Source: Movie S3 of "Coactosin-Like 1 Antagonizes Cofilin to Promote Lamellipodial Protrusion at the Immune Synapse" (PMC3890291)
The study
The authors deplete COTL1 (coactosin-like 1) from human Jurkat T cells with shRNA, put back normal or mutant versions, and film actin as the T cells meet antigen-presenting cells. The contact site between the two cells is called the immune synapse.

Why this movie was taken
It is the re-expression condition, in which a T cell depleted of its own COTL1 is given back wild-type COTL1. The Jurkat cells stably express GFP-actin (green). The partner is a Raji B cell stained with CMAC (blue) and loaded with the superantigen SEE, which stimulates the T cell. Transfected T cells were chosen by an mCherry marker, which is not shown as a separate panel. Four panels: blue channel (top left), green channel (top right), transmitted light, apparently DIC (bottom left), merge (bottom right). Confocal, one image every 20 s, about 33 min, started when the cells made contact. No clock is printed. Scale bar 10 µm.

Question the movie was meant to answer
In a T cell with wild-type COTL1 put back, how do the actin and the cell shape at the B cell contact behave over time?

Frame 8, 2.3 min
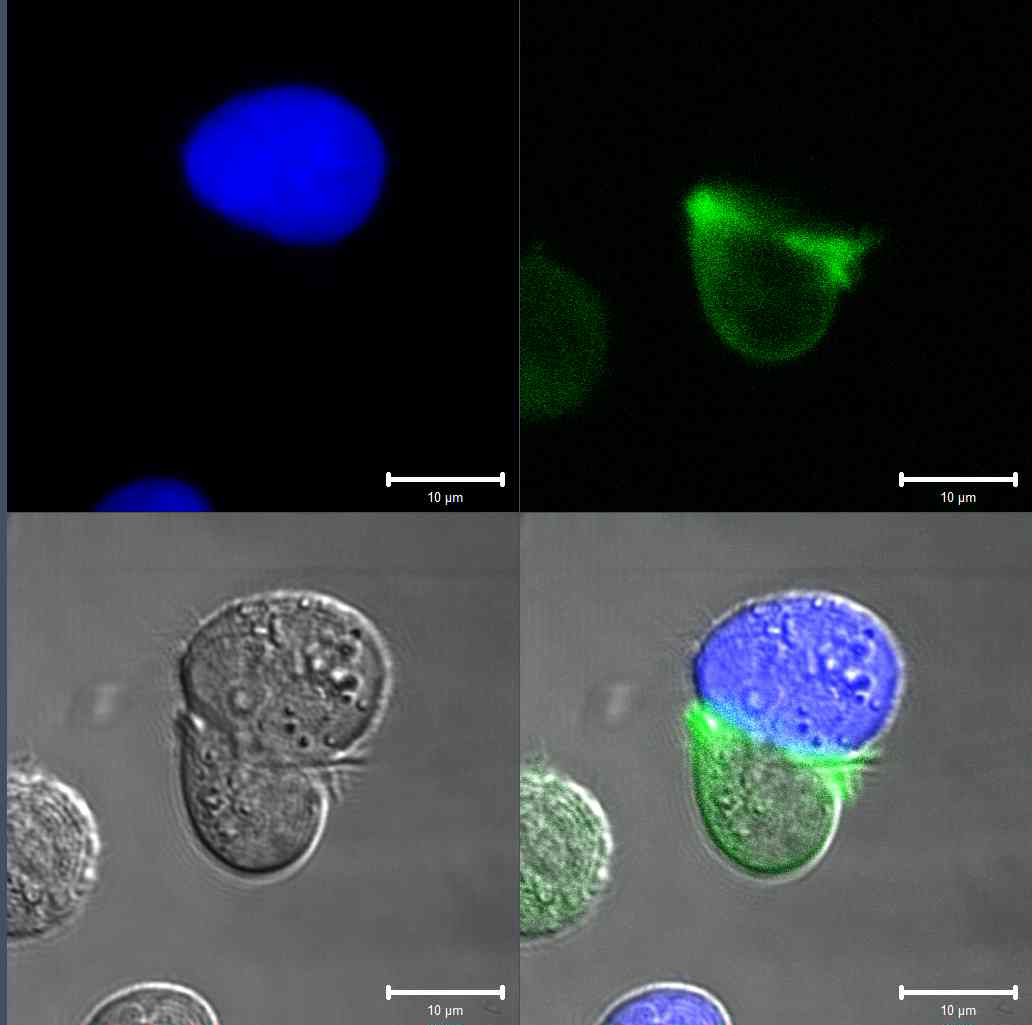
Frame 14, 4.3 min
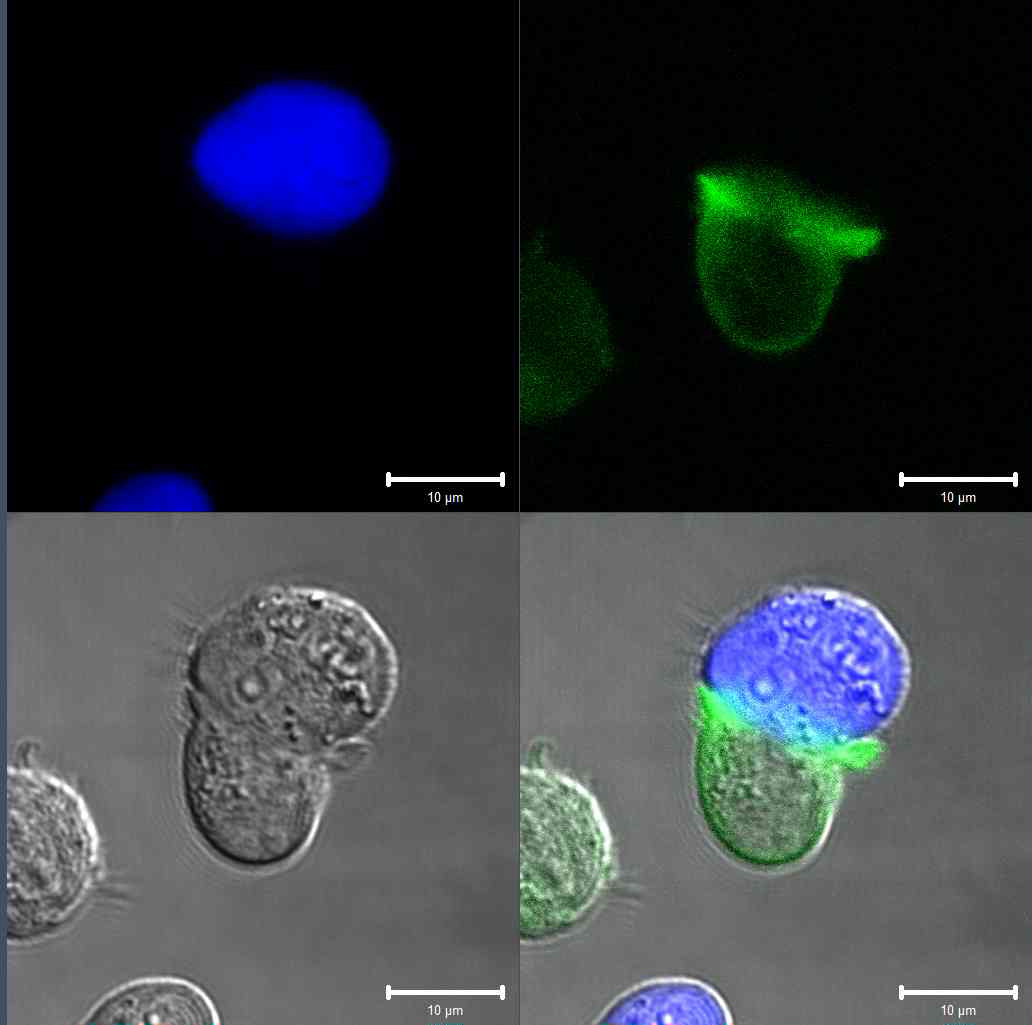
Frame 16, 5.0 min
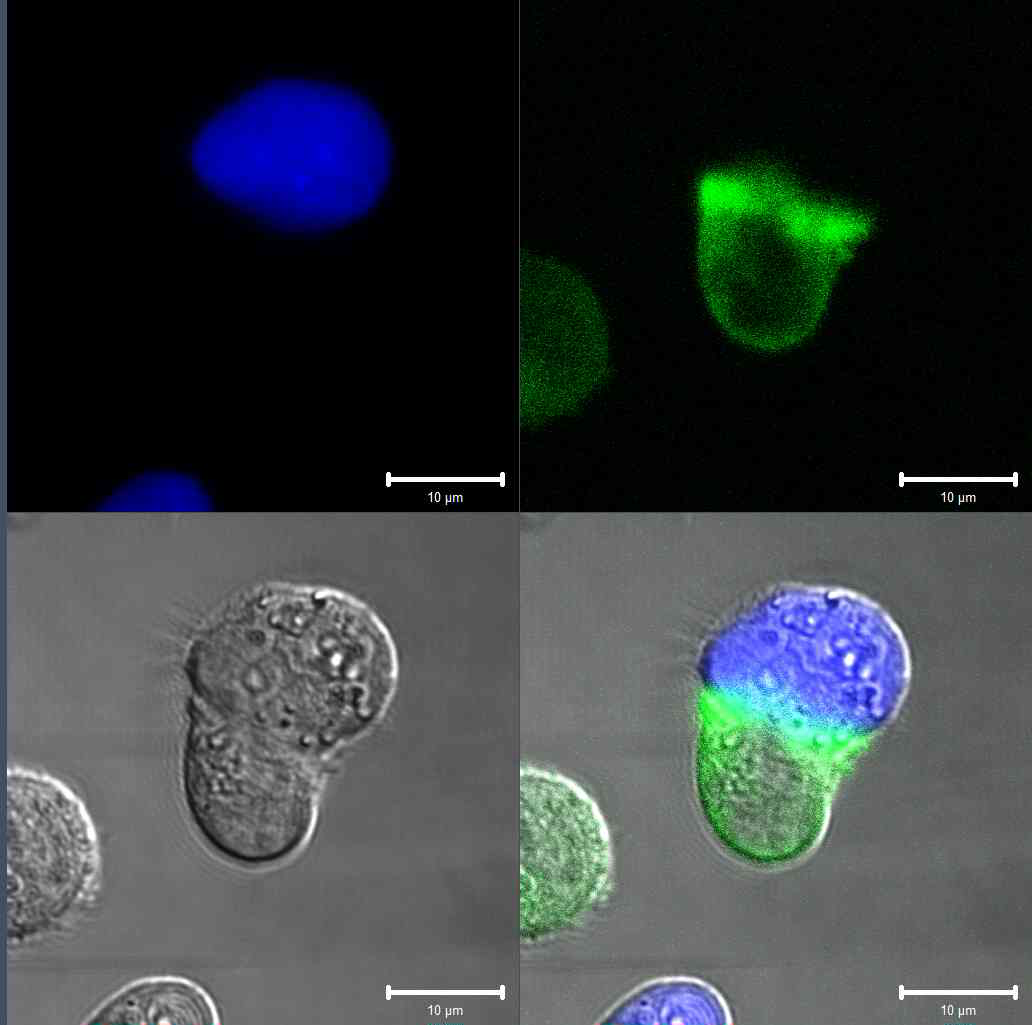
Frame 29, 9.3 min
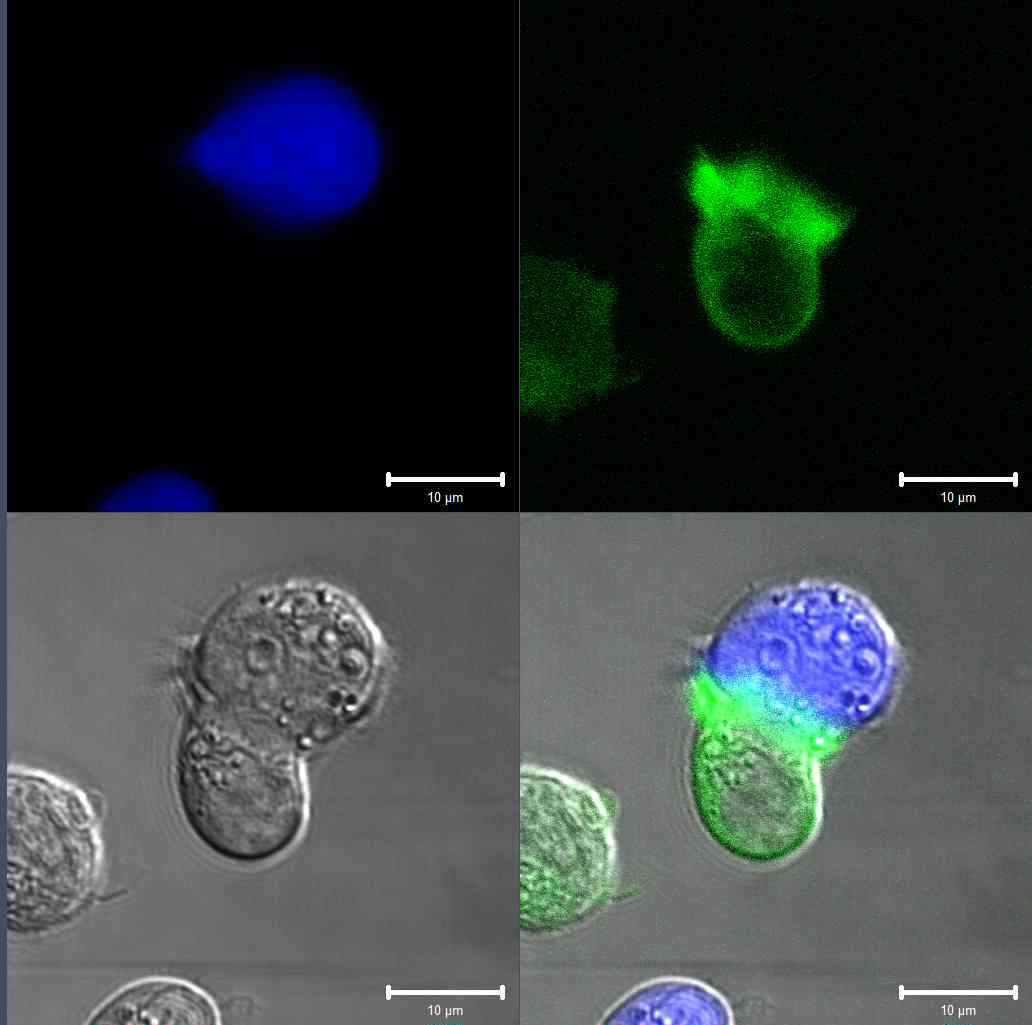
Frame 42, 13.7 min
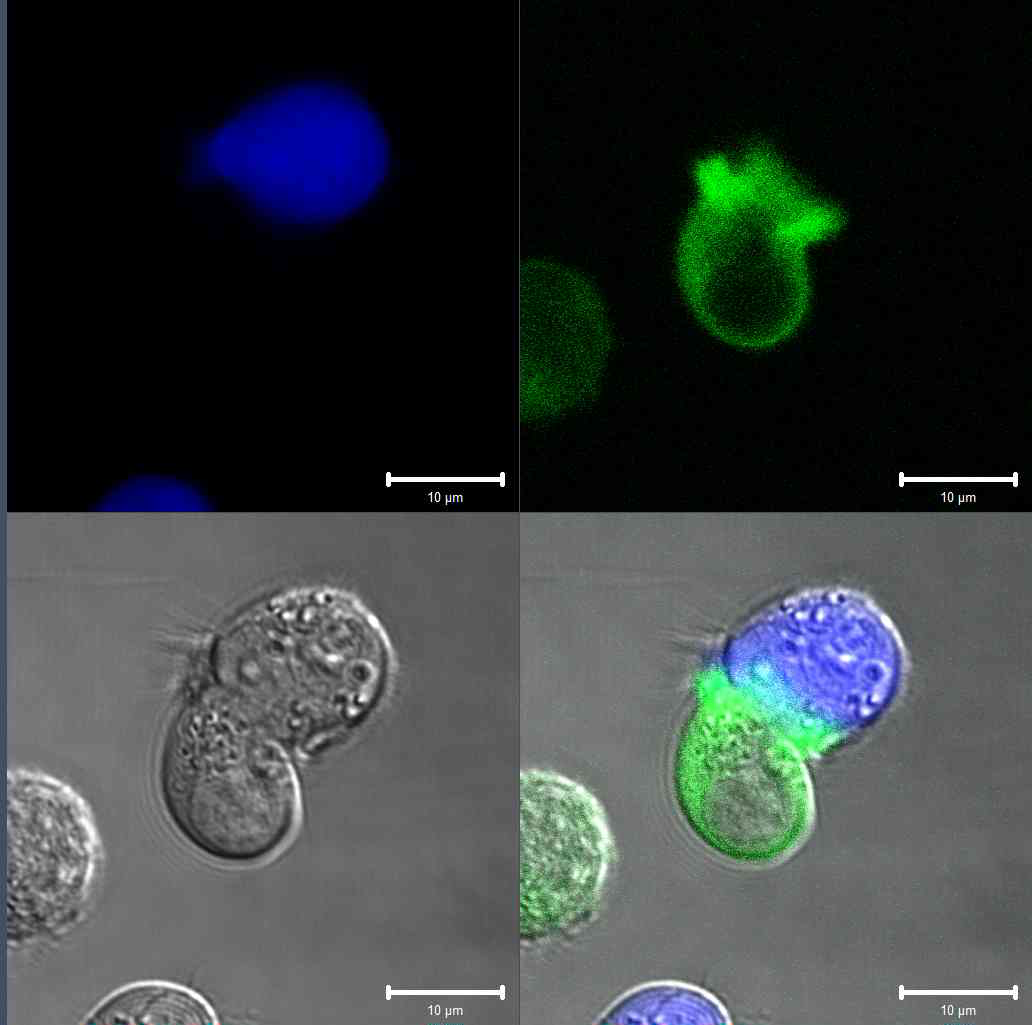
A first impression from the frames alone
The B cell shrinks in the plane while leaving fine side fibres, so it may be losing spread area rather than volume. Seen: the B cell begins broad and pear-shaped. Fine parallel projections appear on its first-ruffle flank from about 2.3 min and stay there to the end. Similar spikes appear on the other flank by about 14-15 min. Over the movie the CMAC area roughly halves (earlier measurement, about 170 to 90 µm²). The partly visible CMAC-stained B cell at the field edge shows no comparable loss. Known: a cell that withdraws an adherent margin leaves retraction fibres. Inference: the stimulated T cell, or contact itself, may make its partner de-adhere and contract, taking its volume upward out of the slice. This competes with true shrinkage or early injury and is not part of the usual T-cell-centred account. The second B cell is only partly in view, so it is a weak control.

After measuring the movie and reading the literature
Partner B cell draws in, leaving threads behind
In one T cell and B cell pair, the B cell draws back its margin and leaves thin threads whose outer ends stay roughly in place, while part of its apparent halving in size probably comes from leaving the focal plane and from the T cell pushing in.

No z-stack, substrate image or viability dye exists, so height, detachment and cause cannot be tested. What follows concerns one B cell in one movie.

A B cell waiting on poly-L-lysine glass is lightly spread when the T cell arrives. The first reader saw it get smaller, saw threads on both sides, and suggested loss of spread area rather than volume. This holds on one side of the cell.

The area loss is real but larger in the blue channel. CMAC area falls 176 to 93 µm²; a hand-drawn transmitted-light outline falls 231 to 164, or 29%. The B cell's blue edge widens from 1.8 to 2.7 µm while the T cell's far edge gets sharper, so whole-field focus drift is excluded. Edge blur is not specific: the B cell in S1 also blurs, with little loss. The blue core does not brighten as a retained dye would in a shrinking cell; it fades within the bleaching range of the sister movies.

On the tapered side the ruffle withdraws in the first minutes and fine lines remain. The margin then moves about 2 µm inward, while the outer limit of the lines does not follow it (slopes -0.33 ± 0.23 and 0.00 ± 0.22). That is how retraction fibres behave, although the upper fan drifts 0.6 µm inward by the end and compression hides single tips. The opposite flank carries a mobile fringe and then a bleb, not lasting fibres. Late knobs keep early injury open.

By 8 min, 84% of the lost footprint contains T cell actin; by the end 32% does. Intrusion comes first, and withdrawal adds to it.

Across movies the result is mixed. Strong loss appears in 2 of 6 (S3 and S9). In S9 CMAC falls 253 to 4 while a neighbour stays bright and actin fills the mask. But S1 and S10 have lamellae and lose only 22% and 6%, and an unscored B cell in S4 lost 21%. The persistent fibre fan occurs in none of the other five. T cell causation is untested.

The paper describes the T cell side only; Figs 3, 6 and S1 do not measure the B cell. Rounding with retraction fibres is well known, and macrophages shovel bacteria off surfaces. What is left as new is one B cell partner doing this inside a conjugate. A z-stack, a substrate-contact image, a viability dye and B cells without SEE would decide it.

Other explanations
1. True shrinkage or early injury, including phototoxicity (about 28%, may coexist). For: DIC -29%, knobs, coarse texture, bleb; unscored S4 B cell -21%. Against: no rise in CMAC concentration; DIC loss smaller than CMAC loss. Viability untested.

2. Only T cell lamella displacing or covering the B cell in the slice (about 12% as sole cause). For: 84% of early lost footprint has actin. Against: 32% at the end, DIC shrinks, left margin recedes.

3. Bleaching or display artefact (about 3%). Against: relative threshold and DIC fall; S4 partner bleaches by half without area loss.

4. Focus drift of the whole field (about 2%). Against: T cell edge sharpens.

5. For the fibres only (about 20%): newly extended filopodia. For: S2 stalks, S10 brush. Against: the fan appears as the ruffle withdraws, and its limit stays put.

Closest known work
PMC10165398 (opened), nearest: HeLa cells losing adhesion round up and leave retraction fibres; tips stay in mitosis but slip with Accutase. Same: fibres left as footprint shrinks. Differs: enzyme or mitosis as trigger. What is left as new: only that a B cell partner in a T cell conjugate does this, in 1 cell.

PMC3791455 (opened): macrophage lamellipodium pushes under a bound bacterium and lifts it. Same: lamella of an immune cell under an attached partner. Differs: bacterium and phagocyte, shown with cross-sections; here no z data.

PMC4549951 (opened): T cell shape on DCs; returned passages describe the T cell only.

PMC3443229 (abstract only): adhesion forces of B:T and DC:T conjugates, not partner detachment.

PMC8410835 (abstract only): cytotoxic T cell hits; relevant to injury, not Jurkat conjugates.

PMC3890291 (source): does not report it.

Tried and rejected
Frame-to-frame fibre correlation: not better than background at long lag. Automatic body-edge finder in fan rows: unstable. Tip in frames 6-10: spoiled by a floating object. T cell edge at frame 7 in DIC (gradient 11.4): the cell centre was mislocated, not used. Retraction fibres on the second flank: rejected, ruffle and bleb. Focus drift and bleaching as sole causes: rejected. 'Lamella means B cell loss': not upheld, 2 of 4. Edge blur as a specific sign of lifting: weakened by S1.

